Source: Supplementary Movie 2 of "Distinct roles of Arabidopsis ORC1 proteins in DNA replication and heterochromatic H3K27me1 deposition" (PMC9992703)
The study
ORC1 is a subunit of the origin recognition complex, which marks the sites where DNA replication can start. Arabidopsis has two ORC1 genes, ORC1a and ORC1b. The authors compare where the two proteins are found, how they behave during the cell cycle, and what happens in mutants.

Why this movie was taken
It is part of the live imaging of ORC1b in root cells as they pass through the cell cycle. Seedlings carry ORC1b fused to GFP under its own promoter (green; brightness reports the amount of the fusion protein). No other colour is visible in the frames shown. Single panel, confocal time lapse of a living root. The printed clock runs from 00:00 to 02:27, read as hours:minutes; 50 frames fit about 3 min per frame. Arrows and arrowheads were added by the authors to point out cells; they are at the same image positions in the first and last frames. Scale bar 10 µm.

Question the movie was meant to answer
Does the amount of ORC1b-GFP in individual nuclei change over time, and if so how and how fast?

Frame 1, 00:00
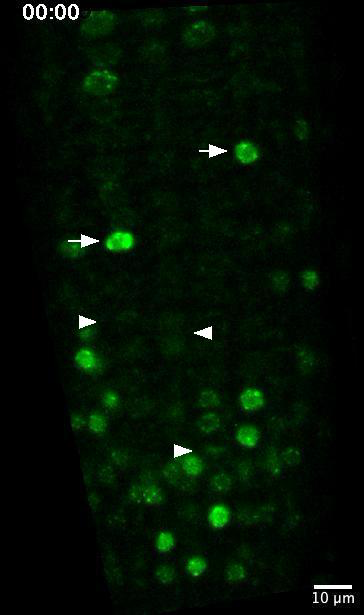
The root meristem is a population of cells dividing out of step with one another, so a single frame should sample many cell-cycle stages. In eukaryotes generally, ORC1 helps ORC bind origins, where CDC6 and CDT1 help it load the MCM helicase before S phase; origins must then be kept from re-licensing until after the next mitosis. One way to ensure this is to limit ORC1 itself: human ORC1 is ubiquitinated and degraded around the G1-to-S transition [PMC4987141]. Because ORC1b-GFP is driven by its own promoter, its brightness reports the balance of synthesis and destruction, and following single nuclei tests whether that balance shifts.

At the start, ORC1b is concentrated in nuclei, but in very unequal amounts. The two arrowed nuclei are loaded with it and other nuclei hold intermediate or faint levels. The cells at the left and lowest arrowheads show only a faint bar lying across the file, possibly condensed chromosomes carrying a little ORC1b, and the right arrowhead points to diffuse, weak signal. Such patchiness fits cell-cycle control, though depth in the tissue and cell type could contribute. Small, closely spaced nuclei at one end probably lie nearer the tip, while larger, sparser ones at the other may belong to older cells. Bright spots within some nuclei suggest chromatin-associated ORC1b, and darker areas are probably nucleoli. One frame cannot distinguish stable differences from cycling levels.

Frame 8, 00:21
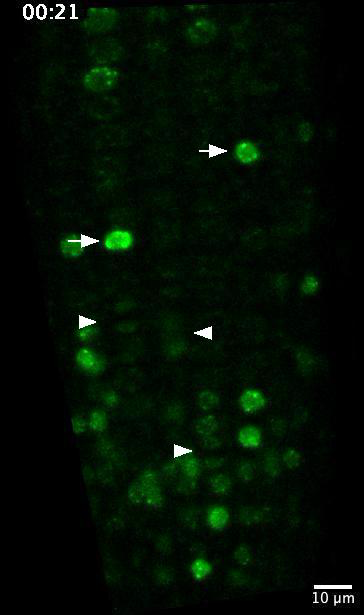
Two opposite ORC1b behaviours now appear in single cells. Near the presumed tip end, one well-loaded nucleus starts losing ORC1b at once and dims steadily, keeping about a quarter by 00:18 and less by 00:21, while the bright nucleus tipward of it stays loaded. Loss this selective suggests active destruction, probably by the proteasome, rather than halted synthesis or bleaching. Entry into S phase would fit, but there is no S-phase marker here and the nucleus could have drifted partly out of focus.

Meanwhile, at the left and lowest arrowheads, the faint bar of ORC1b, probably a metaphase plate, splits between 00:06 and 00:09 into two parallel bars lying across the root axis, which then move apart: anaphase. These cells are dividing with a little ORC1b on or around their chromosomes, so daughters may inherit some, ready for licensing in G1; human ORC1 binds mitotic chromosomes and passes to daughters in this way [PMC4987141]. At the right arrowhead only blurred, weak signal is seen, with no bar. Both arrowed nuclei hold their ORC1b, showing that high levels can persist for at least 21 minutes.

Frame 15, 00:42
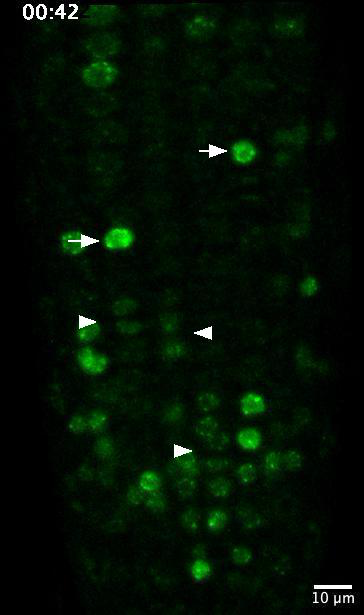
The newly divided cells are rebuilding interphase nuclei, and those at the left arrowhead are gaining ORC1b. There the thin sister bars thicken and round up by 00:39–00:42, about half an hour after anaphase, with roughly twice the ORC1b they had at 00:21. Synthesis with nuclear import would explain this, and would supply ORC for licensing in the new G1. However, much of the brightening falls between 00:36 and 00:39, when the focal plane shifts and unrelated nuclei appear or vanish; whether the daughters keep gaining is the test. The sisters at the lowest arrowhead also become flattened, speckled nuclei but stay faint. At the right arrowhead, two blurred nuclei sharpen briefly with the focus shift, and no division is seen.

Another loaded nucleus near the presumed tip, across the root from the one that emptied first, loses more than half of its ORC1b between 00:21 and 00:36, before the focus shift. A second cell clearing at a different time supports a cell-specific trigger.

Both arrowed nuclei remain heavily loaded at 42 minutes, with ORC1b around a darker, probably nucleolar, centre, which argues against general bleaching.

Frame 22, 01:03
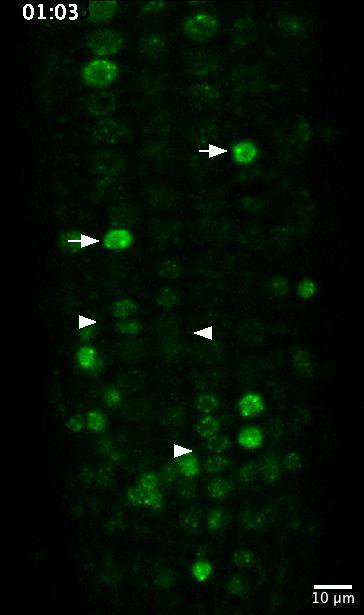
The left-arrowhead daughters keep filling, slowly. More than 50 minutes past anaphase, their nuclei are rounder and hold about a quarter more ORC1b than at 00:42, even though the focal plane is meanwhile drifting back and other nuclei brought in by the earlier shift are fading. If these cells are in G1, ORC1b synthesis outpaces destruction there. The sisters at the lowest arrowhead behave differently, staying dim and speckled, so gain is not uniform among new daughters.

At the right arrowhead, the two blurred nuclei fade between 00:45 and 00:57, while a nucleus farther along the same file gradually comes into view. Drift in depth explains this better than destruction. Near the tip, one ring-like bright nucleus dims over about 12 minutes, but the overlapping nuclei beside it sharpen, so its loss of ORC1b is uncertain too.

The first arrowed nucleus, nearer the tip, begins to weaken after about 00:57 and has lost roughly a fifth of its ORC1b by 01:03, which may be the start of clearance, although drift could contribute. The other arrowed nucleus and the bright pair nearer the tip are unchanged, their ORC1b stable or continuously replaced.

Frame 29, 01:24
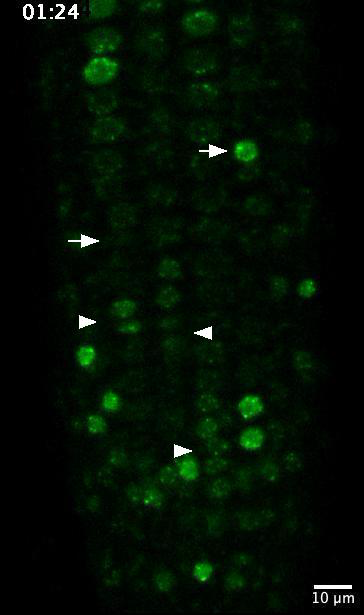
Destruction now empties one arrowed cell: its nucleus holds about 70% of its 00:42 level at 01:06, under half by 01:12 and about a tenth by 01:21. It fades in place as an intact oval, without condensing or dividing, while the other arrowed nucleus and the loaded outer-file nucleus tipward of it keep most of their ORC1b. Bleaching or drift alone therefore fits poorly, although a weaker nucleus in the outer file beside it fades more gradually too. Clearing a long-stable pool in about 20 minutes implies active degradation, probably by the proteasome; S-phase entry is a plausible cue, but it is unmarked here. Another Arabidopsis licensing factor, CDT1a, is used as a G1 marker because it is degraded as S phase begins [PMC10760015].

Beside the right arrowhead, a cell almost without ORC1b shows a thin bar by 01:09–01:12, probably a metaphase plate, which becomes two separated bars by 01:18: anaphase. This is probably the division that arrowhead marks. ORC1b may thus return to chromosomes during mitosis, although compaction or focus could also make it visible.

The left-arrowhead sisters now hold over twice what they had at 00:36, at a similar focal depth, so their gain is real. A small nucleus tipward of that arrowhead also brightens, but the earlier focus shift had hidden it, so part of its rise is recovery of focus.

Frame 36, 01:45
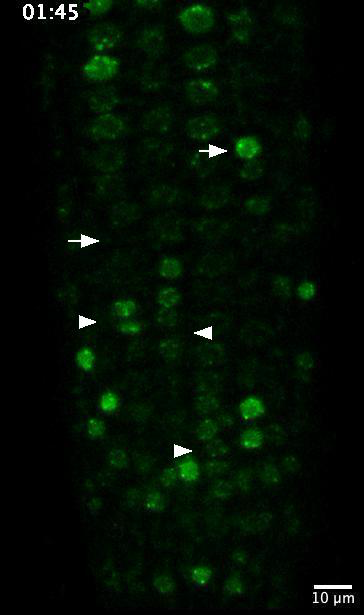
ORC1b is accumulating in several interphase nuclei while others stay empty. The older sisters at the left arrowhead, over 90 minutes past anaphase, gain about 40% more in this interval. Two neighbouring nuclei in the file just above the right arrowhead brighten together, by well over half. Continued synthesis and import in G1 would explain such filling, although nuclei higher in the root also sharpen, so a slow focus change may add to it.

The newest daughters, beside the right arrowhead, are at an earlier step: the two thin bars that separated at 01:18 become rounder, speckled nuclei by 01:39–01:45. The tipward one gains slightly and the other hardly at all, so they mainly keep a small amount of ORC1b as chromatin decondenses. Filling therefore takes an hour or more, whereas clearance takes about 20 minutes.

The arrowed cell that lost its ORC1b stays empty, which weakens a brief focus shift as the cause and suggests that destruction persists or synthesis is off. The other arrowed nucleus remains loaded. Of the bright pair nearer the tip, the tipward nucleus has lost about a third since 01:24 while its partner has lost about a tenth, possibly the start of degradation.

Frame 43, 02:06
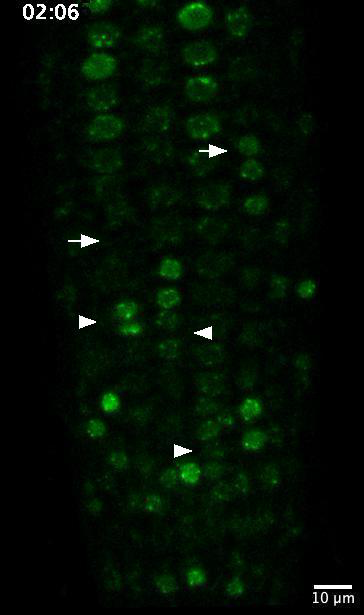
Two more cells now lose their ORC1b, at separate moments. In the left outer file, just tipward of the left arrowhead, a well-loaded nucleus is still bright at 01:48, fades in place through 01:51 and 01:54, and is nearly empty by 02:00, while the bright nucleus tipward of it stays loaded. The remaining arrowed nucleus, loaded for more than 100 minutes, dims from about 01:54 and holds about a third of its ORC1b by 02:06, still round and undivided.

Repeated clearance over roughly 15–20 minutes fits a switch-like degradation programme that each cell triggers on its own schedule, plausibly at S-phase entry. Nuclei around the arrowed one hold steady or brighten, which argues against bleaching, though slight focal drift may contribute to both changes.

Filling continues elsewhere. The left-arrowhead sisters peak near 02:00, almost two hours past anaphase, with several times the ORC1b they had just after dividing and at about two-thirds of the brightness the second arrowed nucleus once had. The two nuclei above the right arrowhead brighten further, while the newest daughters barely gain. The tipward member of the bright pair drops to about half of its earlier level by 01:51 and then stays there, so its loss is partial, and a depth change remains possible.

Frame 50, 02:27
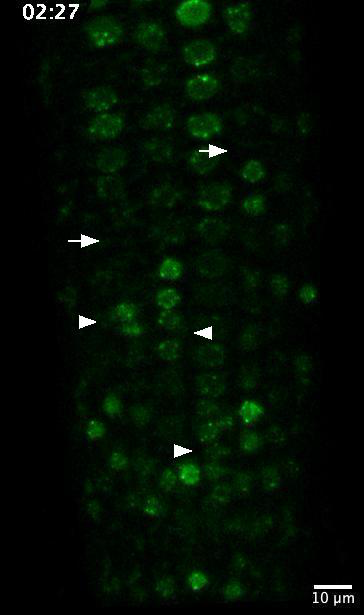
ORC1b destruction now finishes in the second arrowed cell and fires in others. The arrowed nucleus is almost empty by 02:12, about 18 minutes after it began dimming, while its tipward neighbours keep their ORC1b. High in the root, in the file of the first arrowed cell, a large loaded nucleus starts dimming by 02:06, is at half by about 02:09 and is nearly gone by 02:15–02:18, between neighbours that persist. Tipward of the left arrowhead, the small bright nucleus holds until about 02:18, then loses more than half of its signal by 02:27.

Such abrupt, unsynchronised losses support triggered proteolysis, plausibly at S-phase entry, which would help prevent re-licensing; neither proteasome activity nor S phase is marked here. The tipward member of the bright pair dims a little further as its partner recovers, so slow clearance and a slight focal shift are both possible.

The two nuclei above the right arrowhead reach their brightest yet. The right-arrowhead daughters, roughly 70 minutes past anaphase, gain a little but remain faint and speckled. The left-arrowhead sisters blur and weaken by about a quarter, from loss or tilt. Individual ORC1b levels therefore do change: they persist for tens of minutes to nearly two hours, fall over about 15–22 minutes, and build up over an hour or more after mitosis; no complete cycle was followed in one cell.

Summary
The root meristem's cells divide out of step, and each controls its own nuclear store of ORC1b, the subunit that helps ORC mark replication origins. Some nuclei stay heavily loaded for tens of minutes to over 100 minutes, then empty without dividing. A nucleus near the presumed tip end lost most of its ORC1b by 00:21, the first arrowed nucleus emptied between about 01:00 and 01:21, and the second between about 01:54 and 02:12. Several others cleared at their own times.

Mitotic cells carry a little ORC1b: faint bars, probably metaphase plates, separate at the left and lowest arrowheads between 00:06 and 00:09 and beside the right arrowhead by 01:18. The left-arrowhead daughters then fill for almost two hours, to about two-thirds of the brightness the second arrowed nucleus once had; the other daughter pairs stay faint.

In eukaryotes generally, ORC is needed to load MCM before S phase. Filling after mitosis and removal at S-phase entry would supply ORC1b for licensing and then limit re-licensing. The authors caption the movie as loading in G1 and degradation at G1/S, but the movie itself marks neither phase, nor licensing.

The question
Yes. ORC1b rises and falls within individual nuclei, and loss is much faster than gain. The arrowed nuclei are loaded at 00:00 and 00:42; one is empty by 01:24, while the other is still loaded at 01:45 and empty by 02:27. In four nuclei followed to near-emptiness, most of the signal (from 90% to 10%) went in about 15–22 minutes, probably through proteolysis. Persistent neighbours argue against bleaching.

Gain takes an hour or more. The left-arrowhead sisters rise several-fold between 00:12 and 02:00, and more than double between two times at a similar focal depth (about 00:36 and 01:15), so a focus shift cannot explain it all. How much gain belongs to focus is uncertain elsewhere, the lowest-arrowhead sisters hardly gain, and no cell was followed from one division to the next.

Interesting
First, ORC1b is visible on separating chromosome bars. Retention or early reloading during mitosis could give daughters a starting supply; human ORC1 binds mitotic chromosomes and is inherited this way [PMC4987141]. I am fairly confident of the divisions, less of chromatin binding, because compaction could concentrate weak signal. A histone marker and photobleaching of ORC1b-GFP would test binding.

Second, the two neighbouring nuclei in the file just above the right arrowhead are similarly loaded at 01:24 and brighten together more than twofold by 02:27. They may be sisters filling on a shared schedule, whereas the bright pair nearer the tip becomes unequal, one member losing over half its ORC1b. Confidence is moderate to low, since ancestry is unseen and focus drifts. Three-dimensional lineage tracking would show whether sisters fill and clear together.

Third, larger nuclei farther from the presumed tip carry ORC1b in spots, often near the nuclear edge, clearest at 02:27. These could be chromocentres, with ORC1b enriched on heterochromatin, perhaps in cells nearing endoreplication. The spots are convincing; their identity is a guess. Centromere or heterochromatin markers with EdU labelling would test it.

